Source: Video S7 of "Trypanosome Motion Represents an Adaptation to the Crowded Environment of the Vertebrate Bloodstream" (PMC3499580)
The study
The authors use high-speed microscopy, micropillar arrays and computer simulation to study how bloodstream-form Trypanosoma brucei brucei (wild-type strain 427) swims. Its single flagellum is attached along the cell body and protrudes freely at the anterior end.

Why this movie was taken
To get depth information from ordinary two-dimensional imaging. One cell swims on a glass slide in medium of blood viscosity, in transmitted light without fluorescent markers, at 200 frames per second. A piezo stepper shifts the focal plane up and down by 5 µm every 20 ms (50 Hz); a label says this starts after 400 ms. The maximum cell diameter is 3–4 µm. The same recording is shown 10x slowed (left), 5x slowed (right) and in real time (small inset, lower right), so the panels show different moments. Small clocks at the top left of the large panels are in ms; the left one runs from about 40 to 1110. White arrows mark particles that reveal the focus shift. The central drawing is the microscope stage; overlaid text is the authors' commentary. No scale bar.

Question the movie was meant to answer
How do the cell body and flagellum move in three dimensions as the cell swims, and how does their focus change?

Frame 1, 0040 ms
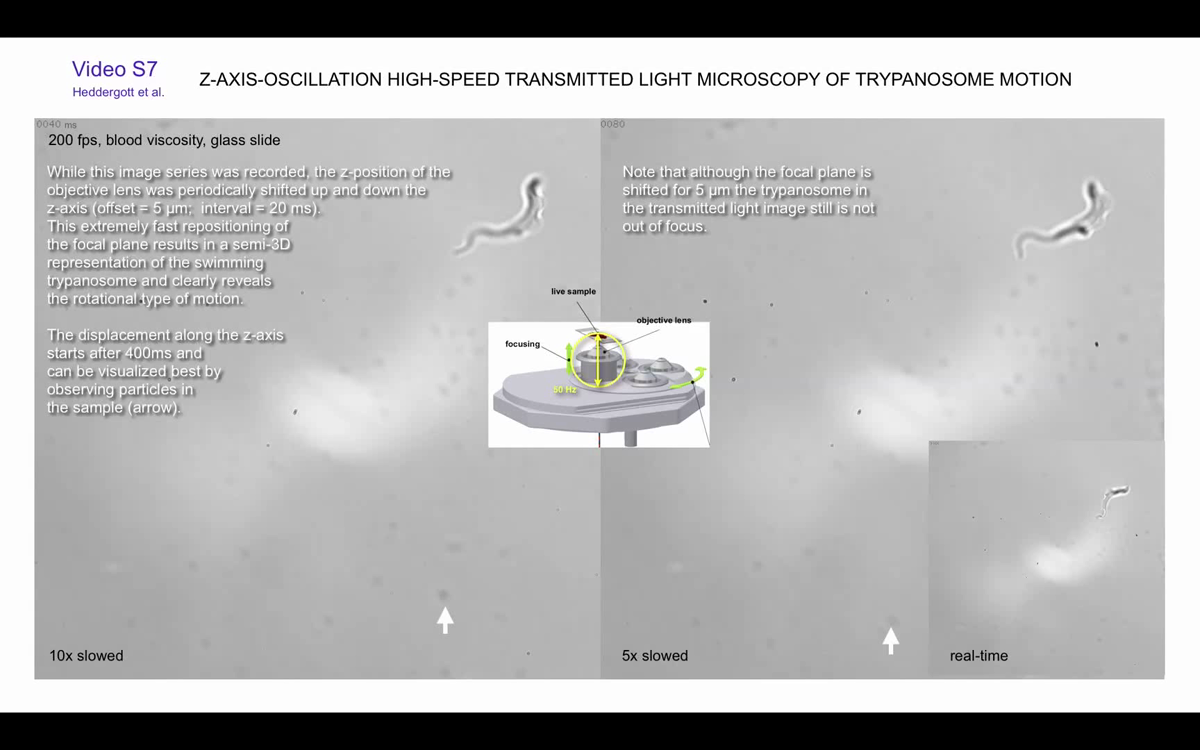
The cell is a bloodstream-form *Trypanosoma brucei*, a parasite that swims through its host's blood with one flagellum. From other work, dynein motors bend the flagellum's 9+2 axoneme, stiffened by the paraflagellar rod, and an attachment zone transmits that bending to an elastic corset of microtubules under the membrane. The flagellum follows a partly helical path along the body, so waves running from its tip to its base should both pull the cell forward, anterior end first, and rotate it. A flat image cannot easily separate rotation from side-to-side bending; rapidly refocusing through 5 µm, slightly more than the widest part of the body, should help by sampling different depths.

At 40 ms refocusing has not begun, so this is the fixed-focus baseline. The cell is already beating: its thick body is bent, and the slender end, probably the anterior with the free flagellum, extends in a shallow wave. By 80 ms, in the faster panel, that end has curled into a hook and the body has changed contour, so bending takes place within tens of milliseconds. The uneven dark and bright edges come from refraction and probably reflect differences in thickness and depth, but rotation and swimming direction cannot yet be judged.

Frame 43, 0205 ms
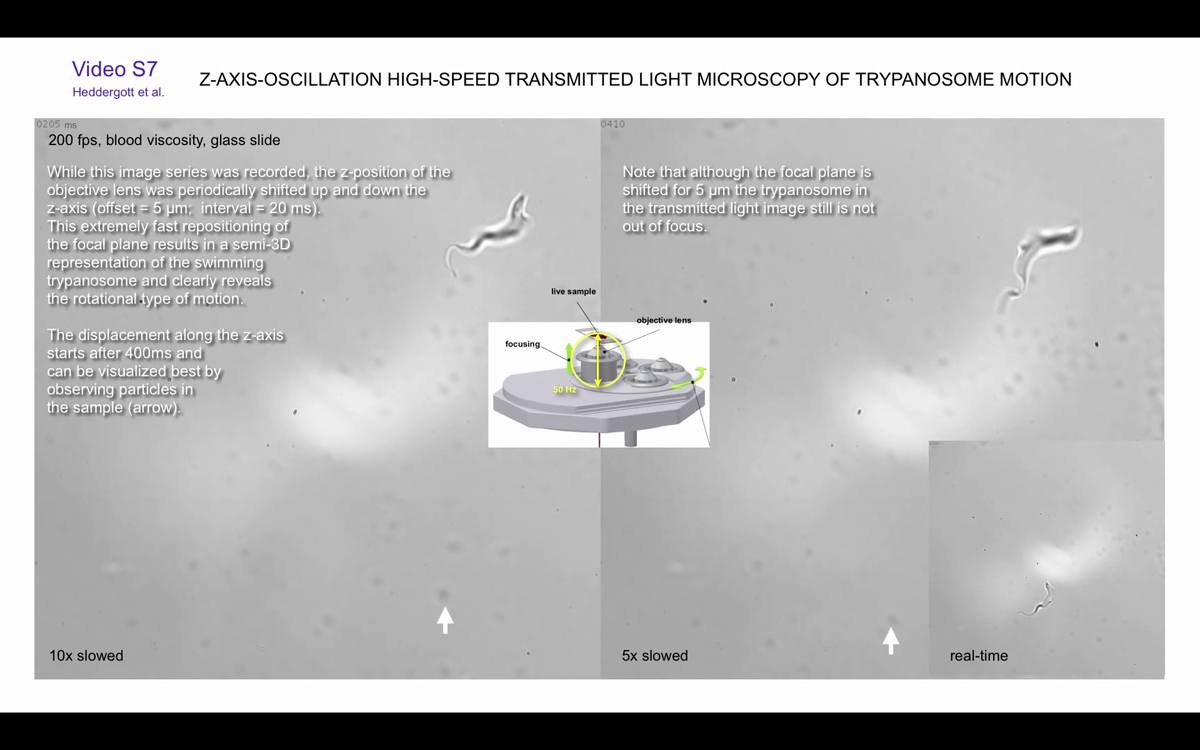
The trypanosome is swimming with its slender end in front, which identifies that end as the anterior with the free flagellum, and it bends from this tip toward the posterior. A hook forms at the tip near 90 ms and lies farther back by 115 ms, when the tip points forward again; new hooks follow near 150 and 215 ms. One beat therefore takes about 65 ms. Focus is still fixed, so this wave belongs to the cell. Progress per bend is small: between 80 and 410 ms, about five beats, the cell advances only about 0.4 of its length. In the real-time view, which runs further ahead, it has travelled more than two body lengths in a fairly steady direction. Viscous drag stops a cell this small from coasting, so it gains ground only while the flagellum beats.

The body also seems to turn. Its forked posterior profile narrows into a compact shape with a dark spot by about 300 ms, then becomes a broad bar by 410 ms. Meanwhile the anterior wave looks almost straight at about 355 ms, then sinuous again, as a flat beat seen edge-on would. Most of this precedes refocusing, so the cell itself is changing. Rotation fits, but bending out of the focal plane could contribute; handedness remains unresolved.

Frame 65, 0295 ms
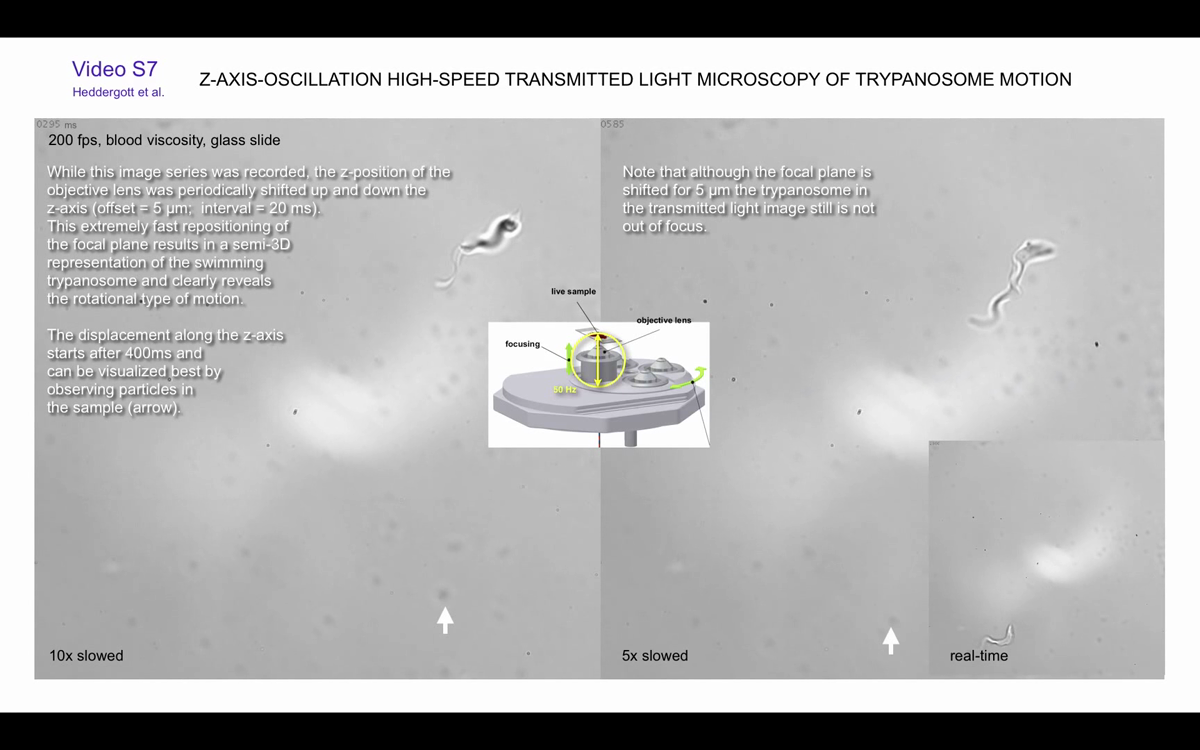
The trypanosome's anterior end is beating much faster than its thick posterior turns. Between 410 and 585 ms, the tip repeatedly switches between a sideways hook and a more forward-pointing shape, while the posterior stays angled to the slender front. The cell advances only about a quarter of its length. The tip alternates with a cycle of about 65 ms, and several bends are present along the slender part at once, each moving back from the tip as waves pass onto the attached flagellum. The sideways bending fades about halfway along the cell, probably because the body is thicker and stiffer there.

Before refocusing, from 205 to 295 ms, the posterior changes from a forked profile to a short rod with a dark end, then to a kinked body. The focus is fixed, so the cell itself must be turning or bending in depth. After 410 ms, the dark posterior becomes paler with clearer edges; refocusing could cause this, so it adds little evidence for rotation.

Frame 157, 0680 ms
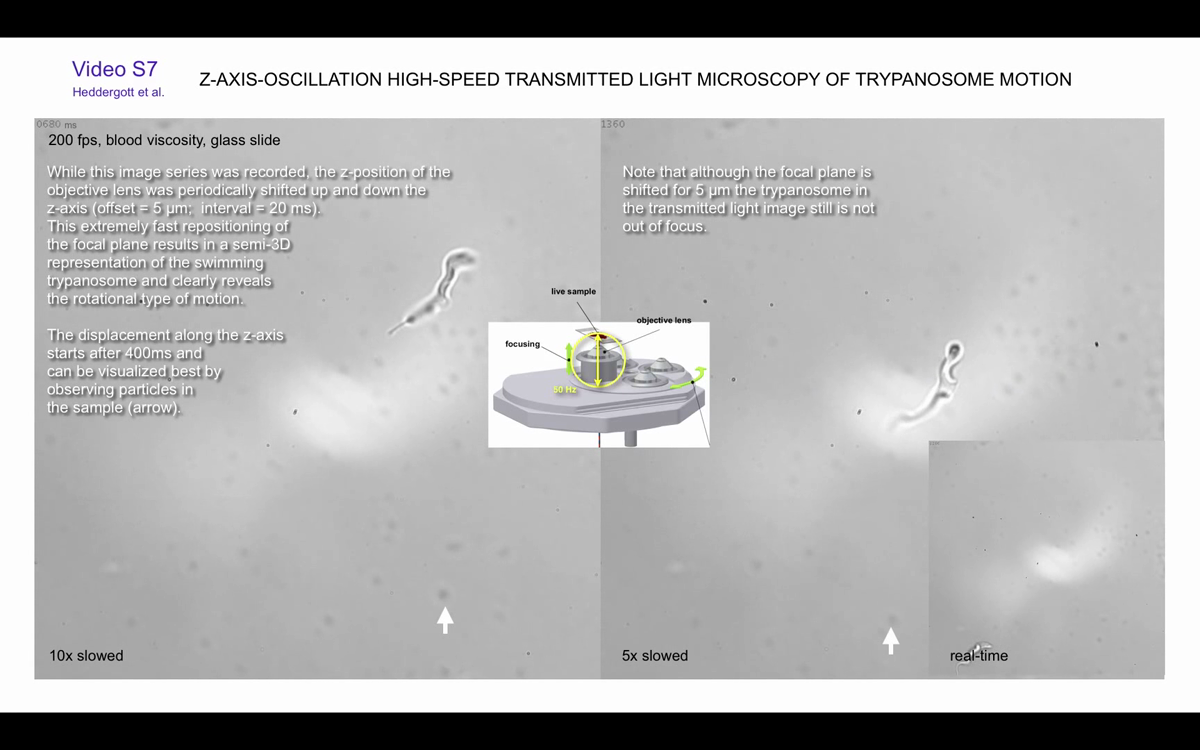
The trypanosome rolls through its first complete cycle of posture while keeping a steady pace and course. It is arched from about 415 to 640 ms, with the posterior crosswise to the front, straightens into an extended profile by about 680–715 ms, and becomes J-shaped by about 730–780 ms, with the posterior upright and the front reaching sideways. It arches again by about 1050 ms and regains the J by 1345 ms. Each pose returns after roughly 615–650 ms, as a bent cell turning once would show. Sideways beating nearly vanishes near 690, 1040 and 1310 ms, about twice per cycle, as expected if a roughly flat beat turns edge-on every half turn. Active bending could reverse the curve but would not readily explain both rhythms.

Bends still run from the tip toward the posterior, and beat after beat works against drag: the cell advances roughly half a length from 295 to 680 ms and 1.1 lengths from 585 to 1360 ms, close to 1.4 lengths per second. At 680 ms the thin tip extends crisply beyond a bright-edged body; at 1360 ms the anterior is pale while the posterior is strongly outlined. Such contrasts within one image suggest that the cell spans different depths, though thickness also contributes. Handedness remains unresolved; model cells turn counterclockwise seen along the swimming direction [PMC4288712].

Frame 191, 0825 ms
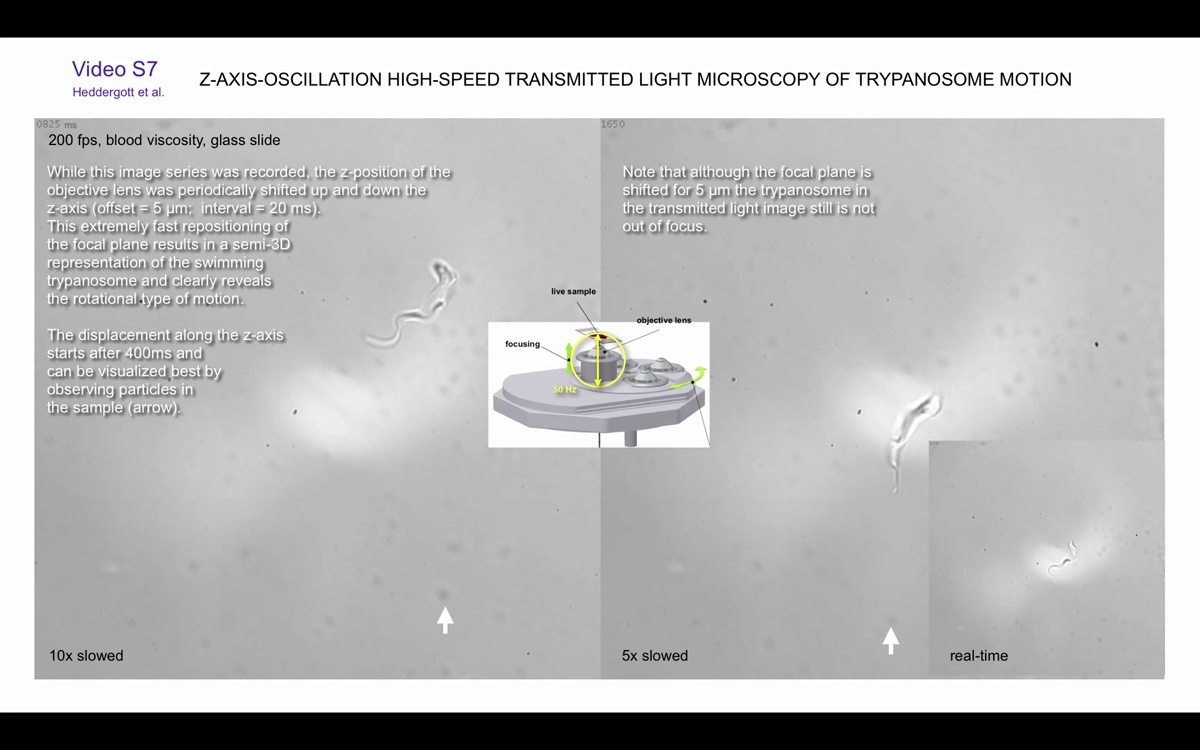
The trypanosome keeps its average course even though its front swings widely, probably because rotation carries each one-sided bend around the swimming axis. From 1360 to 1650 ms the anterior turns from diagonal to steeply sideways, yet the previous real-time view, further ahead, shows the cell later continued diagonally. It advances about half a length in 290 ms, near the earlier pace. The real-time recording has since restarted, so the cell's return there is not a reversal.

The posterior changes from a dark, rounded end at 1360 ms to a sharply angled fold by about 1455 ms, then lies nearly in line with a broad body at 1650 ms. Refocusing alone cannot realign the body, so it must turn or bend. The fold weakens my suggestion that the thick posterior bends little, unless projection exaggerates it.

At 1360 ms the anterior is pale and the posterior strongly outlined; around 1500 ms this is reversed, as expected if the refocused plane samples ends at different depths.

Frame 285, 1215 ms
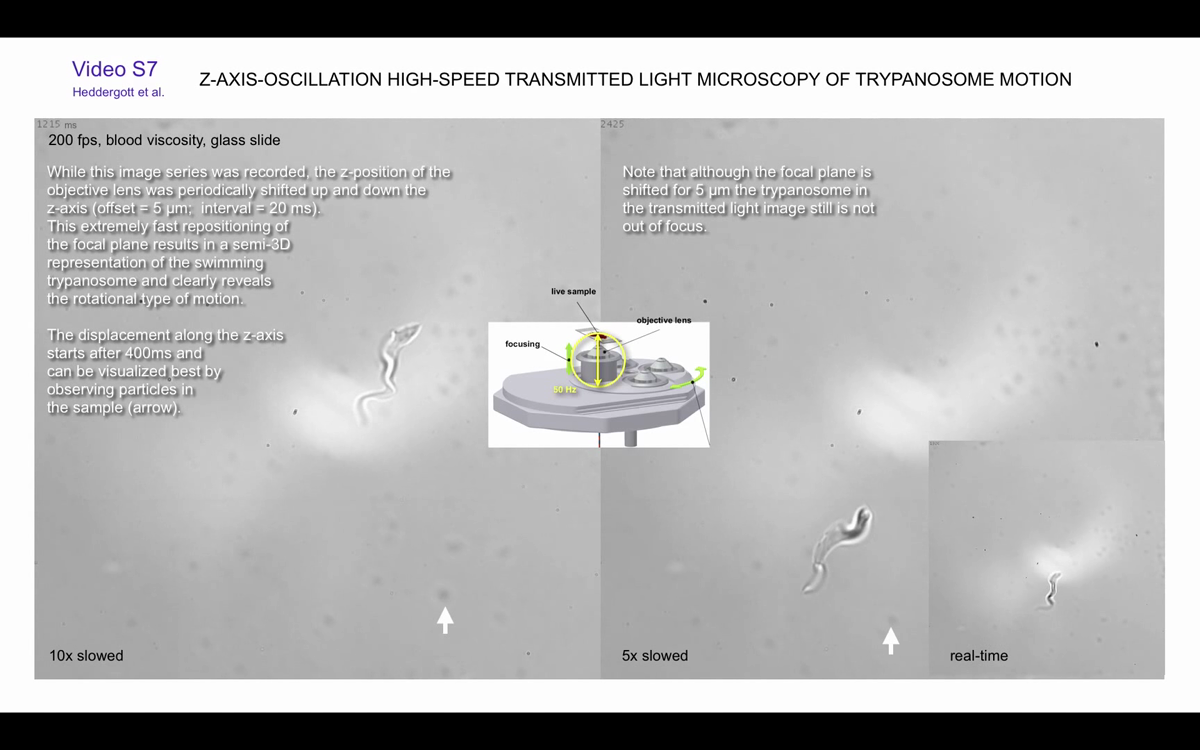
The trypanosome keeps swimming front first, and its anterior end now swings back from steeply sideways to diagonal between about 1780 and 2040 ms. This supports rotation averaging out one-sided bends, though the flagellum could also simply bend the other way. From 1650 to 2425 ms the cell advances about 1.1–1.2 lengths, close to its earlier pace, so the flagellum probably sustains similar thrust through each shape.

The posterior folds sharply away from the front near 1780 ms, stands upright beside it by 2040–2170 ms, becomes forked near 2300 ms, then compact with a dark end by 2425 ms. The cell passed from forked to compact before refocusing began and again near 945–1000 ms; this order, repeated roughly every 650–700 ms, fits rotation of a twisted body better than active bending alone. The front changes from nearly straight near 1985–2025 ms to sinuous by 2170 ms, then straightens again near 2380 ms, about one half turn later. Its bends keep moving from tip toward posterior. It blurs near 2300 ms while the body stays clearer, as expected if the two lie at different depths. Handedness remains unresolved.

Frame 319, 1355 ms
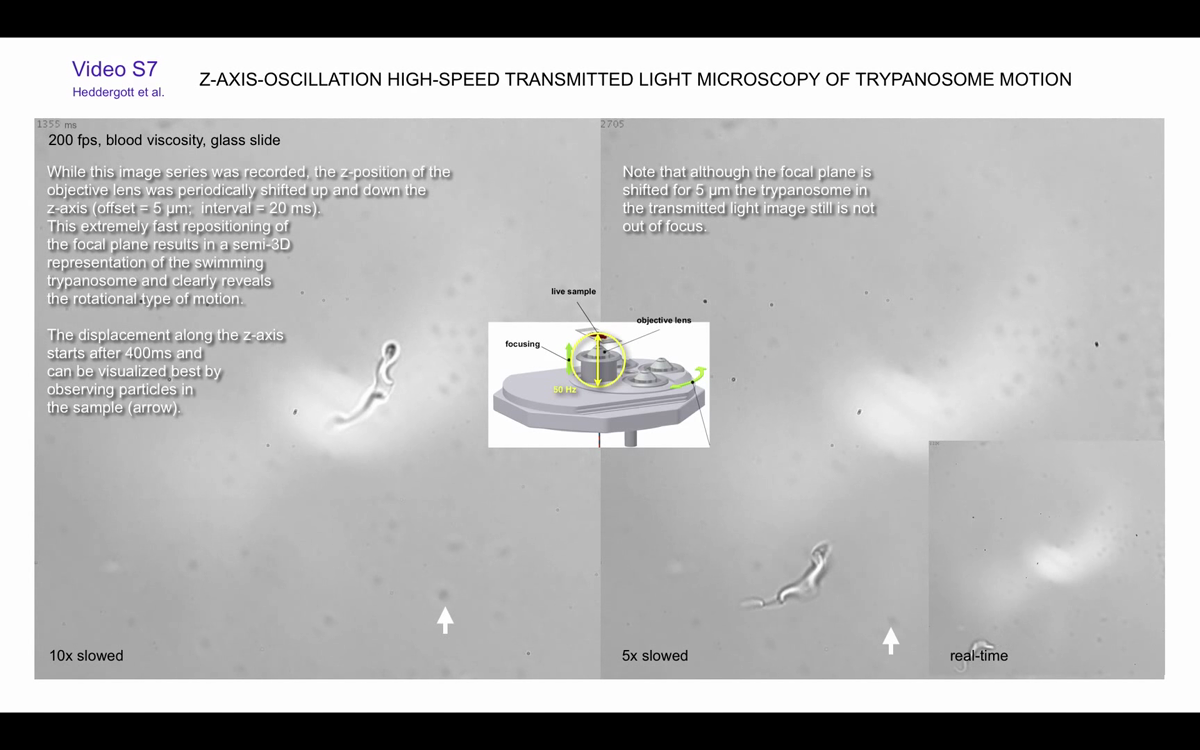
The trypanosome's overall bend reverses sides as it swims, which fits a bent cell turning about its swimming axis better than flagellar bending alone. Around 2515–2565 ms the broad posterior lies crosswise and the front points steeply away. By about 2610 ms the posterior has swung into line with the mid-body, and by 2705 ms it is more upright while the front reaches out to the side, so the cell now curves the opposite way. A bend seen edge-on should pass through such a straighter view. The slower view shows an earlier reversal of the same kind, from arch at 1215–1260 ms to J by 1345 ms. The reversal takes only 100–200 ms, but each pose then holds, and reversals in the same direction have recurred every 600–700 ms. One turn therefore probably takes that long, about ten beats, though the cell bending back in one plane could look similar.

The cell advances about 0.4 length in 280 ms, so thrust seems sustained throughout. The thin front changes faster, from hooked near 2565 ms to sinuous and then arched by 2655 ms, and these bends pass from tip toward posterior, as expected of beats superimposed on a slower roll. Handedness remains unresolved.

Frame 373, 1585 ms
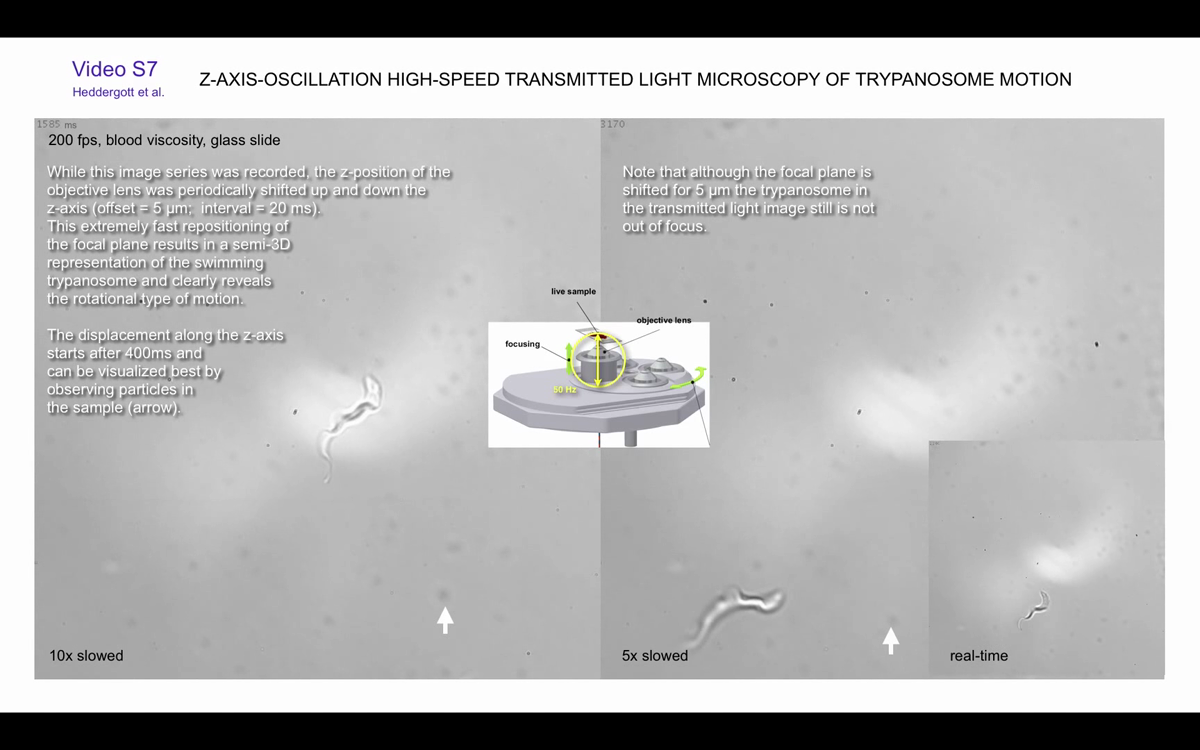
The trypanosome holds one posture for unusually long, so its roll is probably uneven. From about 2705 to 3155 ms its posterior stays up while its front reaches sideways, keeping the same L- or J-shaped curve. Only by 3170 ms has it become an arch, with the front pointing steeply away. The preceding arch lasted only about 200 ms, from 2400 to 2580 ms, so the cell may turn slowly through one pose and quickly through the other; a tilted swimming axis or active bending could also lengthen the J.

The flagellum keeps beating on this slower shape. Between 1355 and 1585 ms the thin front goes from nearly straight to hooked, then sinuous, then steeply downturned, while the posterior changes from a dark rounded end to a broad fold that persists from about 1430 ms. Bends start at the tip and pass backward, so local flagellar bending reshapes the front without turning the whole cell each beat. Sideways bending is largest near 1500 ms and almost absent near 2755 ms, as expected if a roughly flat beat is seen face-on and then edge-on. The cell gains roughly a third of a length here and about 0.6 between 2705 and 3170 ms, so propulsion is steady. Handedness remains unresolved.

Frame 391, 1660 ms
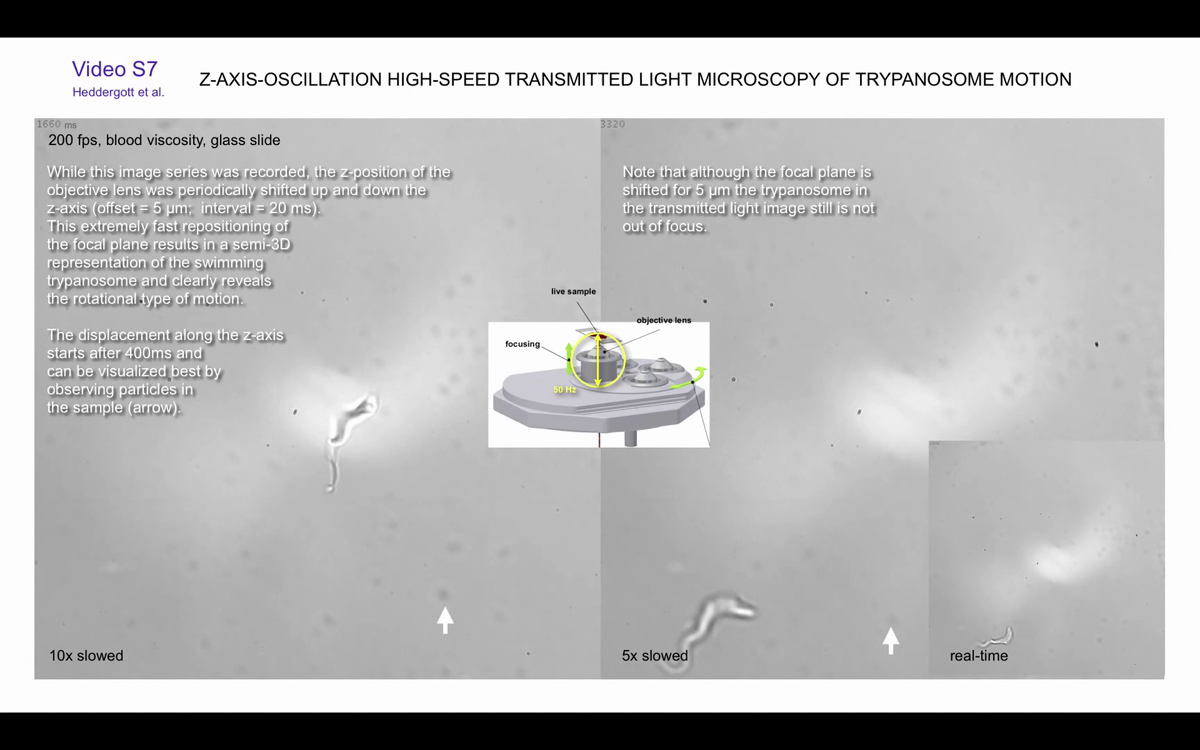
The trypanosome shows local bending again within a slower overall shape. From 3170 to 3320 ms it stays arched, front pointing steeply away, while a narrow ridge appears at the crest near 3245 ms and then smooths out, and the posterior changes from upturned to nearly straight. The ridge could be the edge carrying the attached flagellum coming into view or a passing bend, but refocusing also alters such edges.

This arch resembles the pose near 2540 ms, with the opposite curve in between. Arches also began near 405, 1050, 1710 and 2400 ms, so this is the fifth, and the intervals of about 650–770 ms are probably one turn each, about ten beats and one body length. Two uneven half-turns or active bending could make single intervals differ, but hardly the whole series.

Between 1585 and 1660 ms the thin front goes from hooked to nearly straight, and the upturned posterior fold becomes a broad wedge meeting it at an elbow. The same transition from J to arch is under way here. The cell gains only about 0.15 length, as expected from many small drag-limited steps. Handedness remains unresolved.

